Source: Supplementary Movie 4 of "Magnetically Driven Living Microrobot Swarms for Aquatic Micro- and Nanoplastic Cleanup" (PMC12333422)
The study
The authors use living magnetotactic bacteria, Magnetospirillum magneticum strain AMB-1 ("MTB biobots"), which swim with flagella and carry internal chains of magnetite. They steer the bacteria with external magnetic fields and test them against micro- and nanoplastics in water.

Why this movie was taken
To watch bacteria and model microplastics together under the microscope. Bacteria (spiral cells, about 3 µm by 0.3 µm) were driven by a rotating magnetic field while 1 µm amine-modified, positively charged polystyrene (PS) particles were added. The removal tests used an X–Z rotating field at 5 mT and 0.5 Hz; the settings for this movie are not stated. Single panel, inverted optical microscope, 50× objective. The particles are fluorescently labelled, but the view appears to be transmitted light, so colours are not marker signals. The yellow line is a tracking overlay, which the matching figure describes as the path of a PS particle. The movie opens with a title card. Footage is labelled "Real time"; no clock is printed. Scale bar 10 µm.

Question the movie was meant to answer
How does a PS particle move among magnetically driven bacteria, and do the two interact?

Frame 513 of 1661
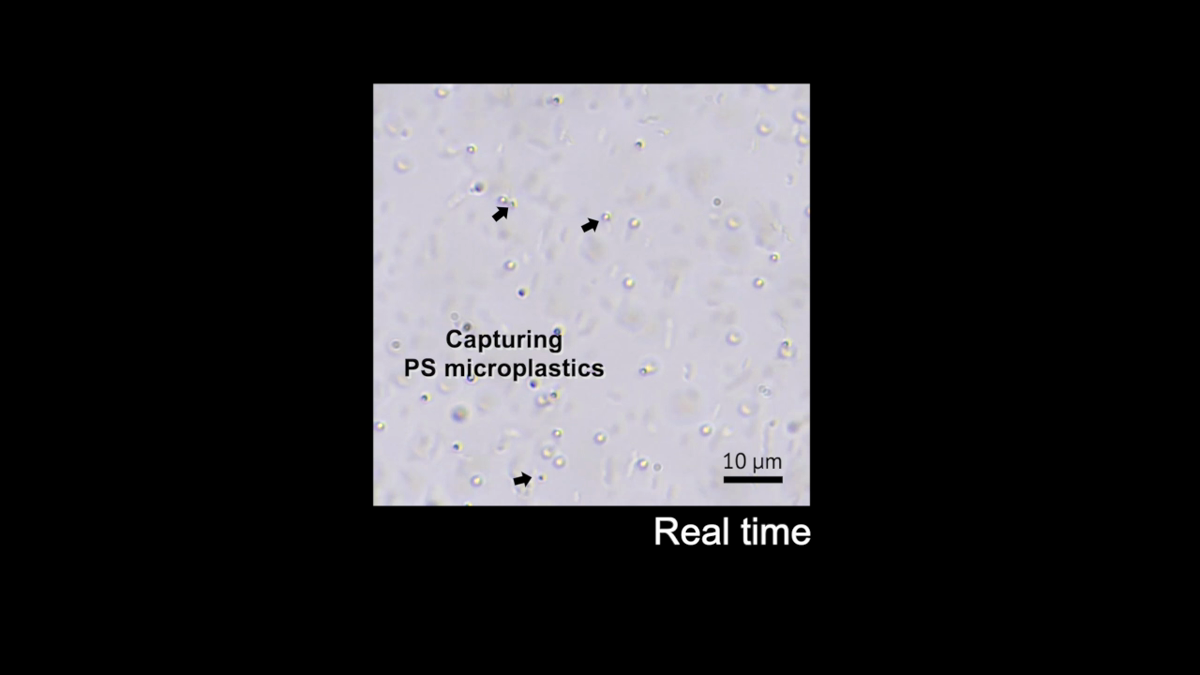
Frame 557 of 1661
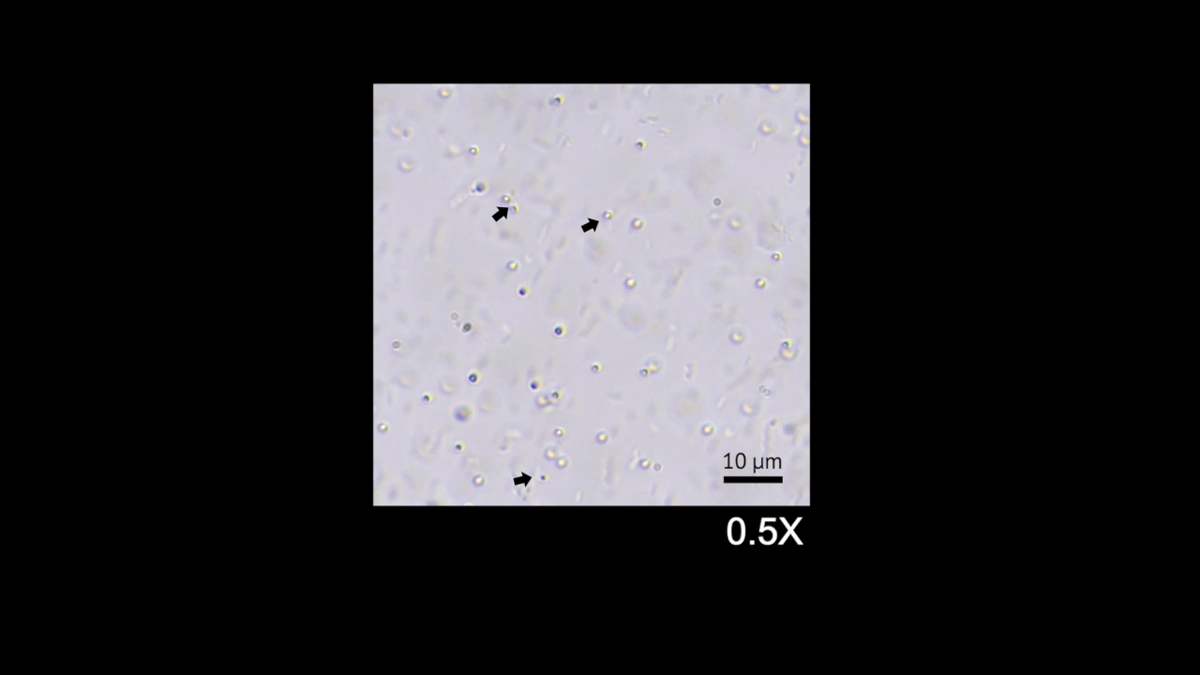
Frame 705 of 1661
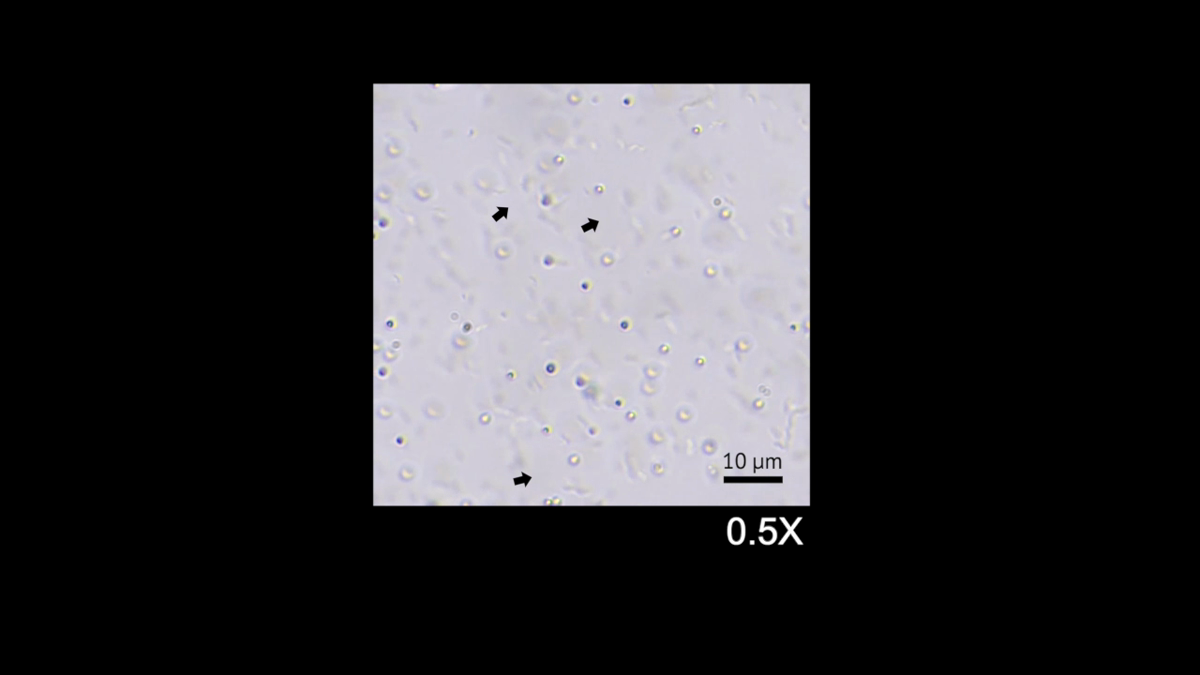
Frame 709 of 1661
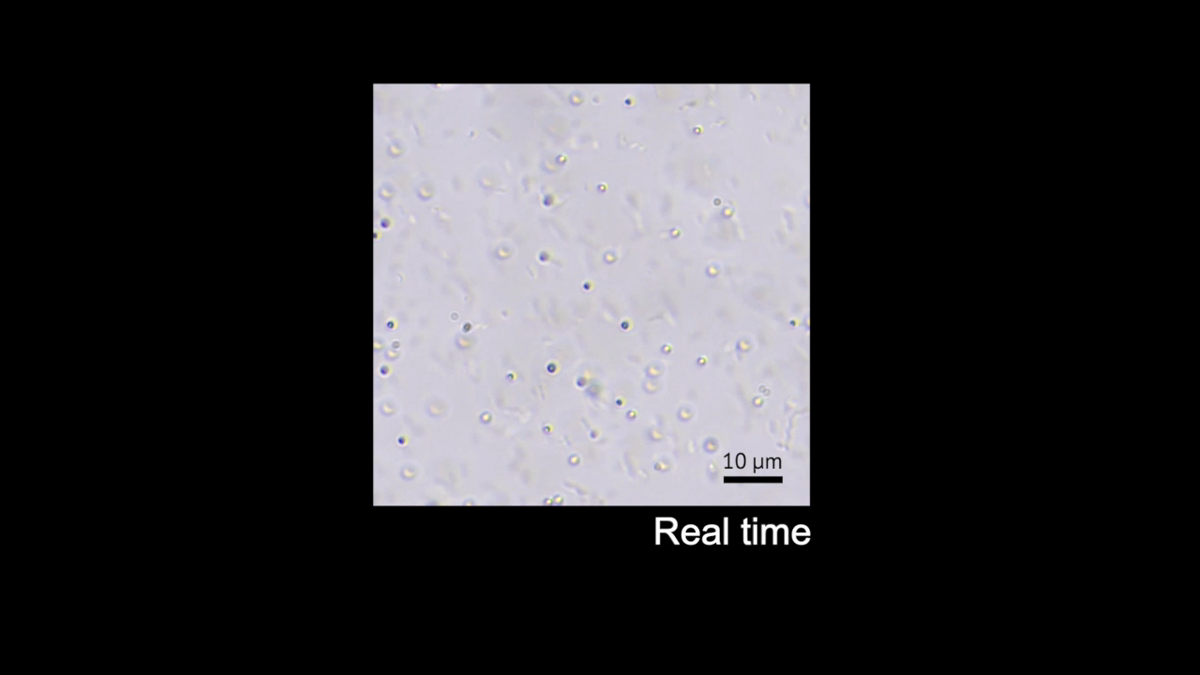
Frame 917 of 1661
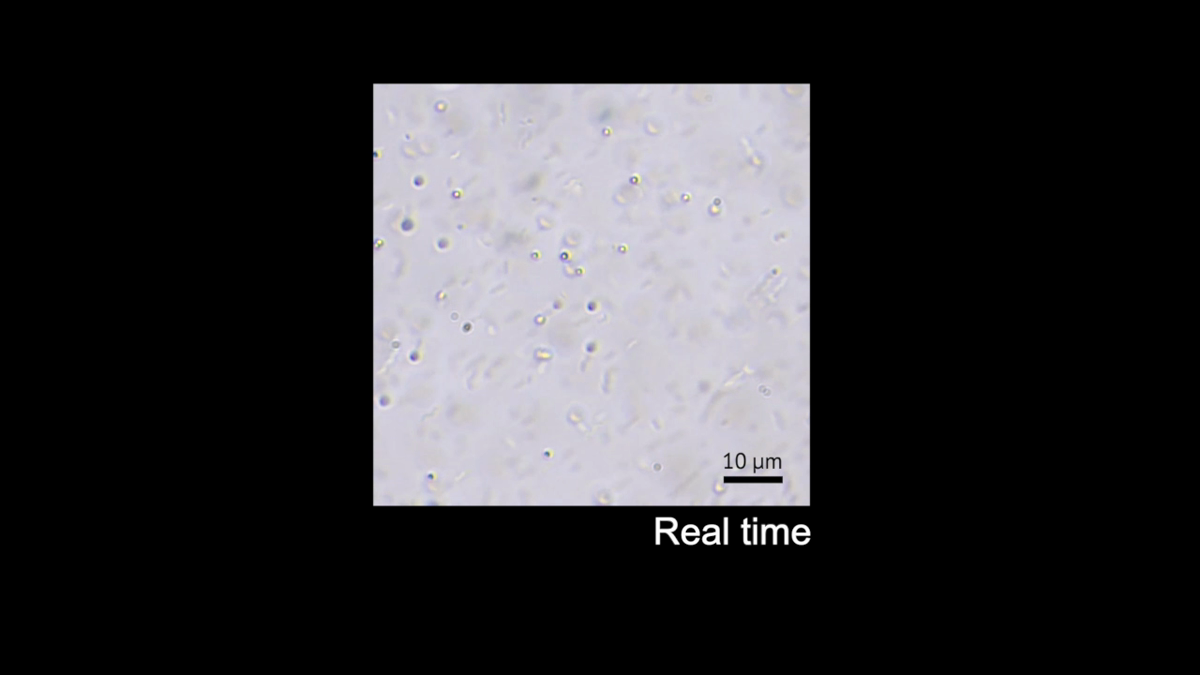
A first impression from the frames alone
Two carried beads travel in nearly opposite directions under one field, with their cells on opposite sides. Seen: the beads move about 145° apart while their streaks lie within about 40° of one diagonal, on opposite sides of the beads, and both streaks turn clockwise. Known: field torque aligns an axis without choosing the swimming direction, and AMB-1 has a flagellum at each pole and can swim either way. Inference: the field sets the cell axis, while each cell's motor state or magnetic polarity sets the direction of transport. A mixed-direction swarm would stir beads rather than deliver them to one place, which matters for the microrobot idea. The remaining angle could be a different lag behind the field.

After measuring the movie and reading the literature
Two bacteria carry beads oppositely in one field
In one clip two bacteria in the same rotating magnetic field pushed plastic beads in clockwise paths but 110-140 degrees apart, probably because one swam the other way along its axis, although the field direction was not recorded and the cause is untested.

What cannot be tested comes first: the movie has no record of field direction, the Methods give no setting for it, and a test for two heading groups was not significant (p=0.20 and 0.17). The result is mainly about one pair.

That pair is real. Beads A and B travelled 118-141 deg apart at f688-709, each with its cell behind it, so both were pushed. The cells lay on opposite sides, axes 50-60 deg apart rather than 40, both turning clockwise. After drift removal the headings differ by 124 deg.

The mean axis of all cells, turning clockwise, stands in for the field. B's axis stays within about 11 deg of it at f682-709, while A's trails by 35-55. At matched axis angles the headings differ by about 110-145 deg. Two bodies turning steadily with one field should differ in lag by less than 90, so I infer that A swam in the opposite sense with extra lag (0.75). The argument assumes a moment along the cell and near-planar rotation; the uneven turning suggests a tilted field, which weakens it. A's offset also wanders, from -51 to +1 deg in one window.

Of 6 distinct carried beads with consistent offsets, 3 went in one sense, including the authors' traced bead, and 3 in the other, both senses occurring in 2 of 2 usable clips. Against a clean split, offsets scatter within each sense, and the four strongest fits at f709-955 share one sense.

Free cells do not show an even mixture. A main direction appears in 5 of 5 clips and no opposite lobe is resolved in 3, but a planted control shows that a minority of 20-30% could be missed. In Movie 2, 0 of 4 tracked cells were antiphase. Mixed-direction transport is therefore seen only among a few carriers, and its effect on delivery was not measured.

The cause is open. Bead B seemed to switch once from moving toward its cell to moving away near f616-625, which would favour motor state over polarity, but the event lies around capture and streak detection fails there.

The source text, Figs 2 and 3, Scheme 1 and SI page 6 compare no directions. The nearest paper opened says cultivated Magnetospirillum cells have no preferred seeking polarity. What remains is a measured bead-carrying example of known behaviour.

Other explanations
1. Same sense, different lag: requires a steady 110-145 deg difference. Disfavoured by the under-90 deg limit, which is inferred, not tested; a tilted field could stretch projected angles. About 0.15. Different lag does contribute the departure from 180.
2. A streak is an unattached cell: each stays with its bead through several tens of frames while turning, but attachment is not resolved optically. About 0.05.
3. Flow carrying the beads: neighbour drift removed; median fitted clockwise speed of all tracked beads is 0.6-1.2 um/s against about 12-18 along axis for A and B in the pushing windows. About 0.02.
4. Tracking or splice artefact: about 0.03.
5. One cell pulls instead of pushes: rejected for f682-709, both trail.

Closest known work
NEAREST, opened by passages: PMC10016748 (same strain) says cultivated Magnetospirillum cells align with field lines but each 'does not display a preferred seeking polarity (north or south)', mentions 'ping-pong' motion, and says almost all cells move in one direction. Same: cells of this strain need not share a direction in one field. Differs: no beads, no paired headings.
PMC13154873 (passages): north-seeking, south-seeking and axial cells in M. gryphiswaldense cultures; cites AMB-1 as bipolarly flagellated. No bead cargo.
PMC6056624 (passages): AMB-1 U-turns at field reversal; no cargo.
PMC9999208 (passages): MSR-1 on 10 um beads, no directional motion.
PMC4573727 and PMC4438326 (AMB-1 reversals): could not be opened; titles only.
LEFT AS NEW: a measured pair of oppositely directed bead-carrying AMB-1 cells in one rotating field, plus 3:3 senses among 6 beads. An illustration, not a new mechanism.

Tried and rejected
Two-group test: negative (p=0.20, n=11; p=0.17, n=6). Pooling in the early and first trajectory clips: rejected, drift subtraction makes false movers of static objects. Harmonic fit: short tracks mix rotation senses.
Free-cell polarity with planted control: main lobe in 5 of 5 clips. No opposite lobe above zero in 3 of 5 (slow, f709-955, second trajectory). The planted control shows 20% opposite cells would be missed in two of these and barely seen in the third, so a minority of roughly 20-30% cannot be excluded. In the no-bead clip the opposite side is 0.0089, equal to the sideways baseline 0.0095 (fraction 0.30, 0.14-0.49), and the early clip is uninformative. My earlier statement of a single lobe in every clip is withdrawn. Movie 1 leftward clip also shows a small opposite shoulder (0.009 against 0.042).
Movie 2 first run failed for memory, repeated.

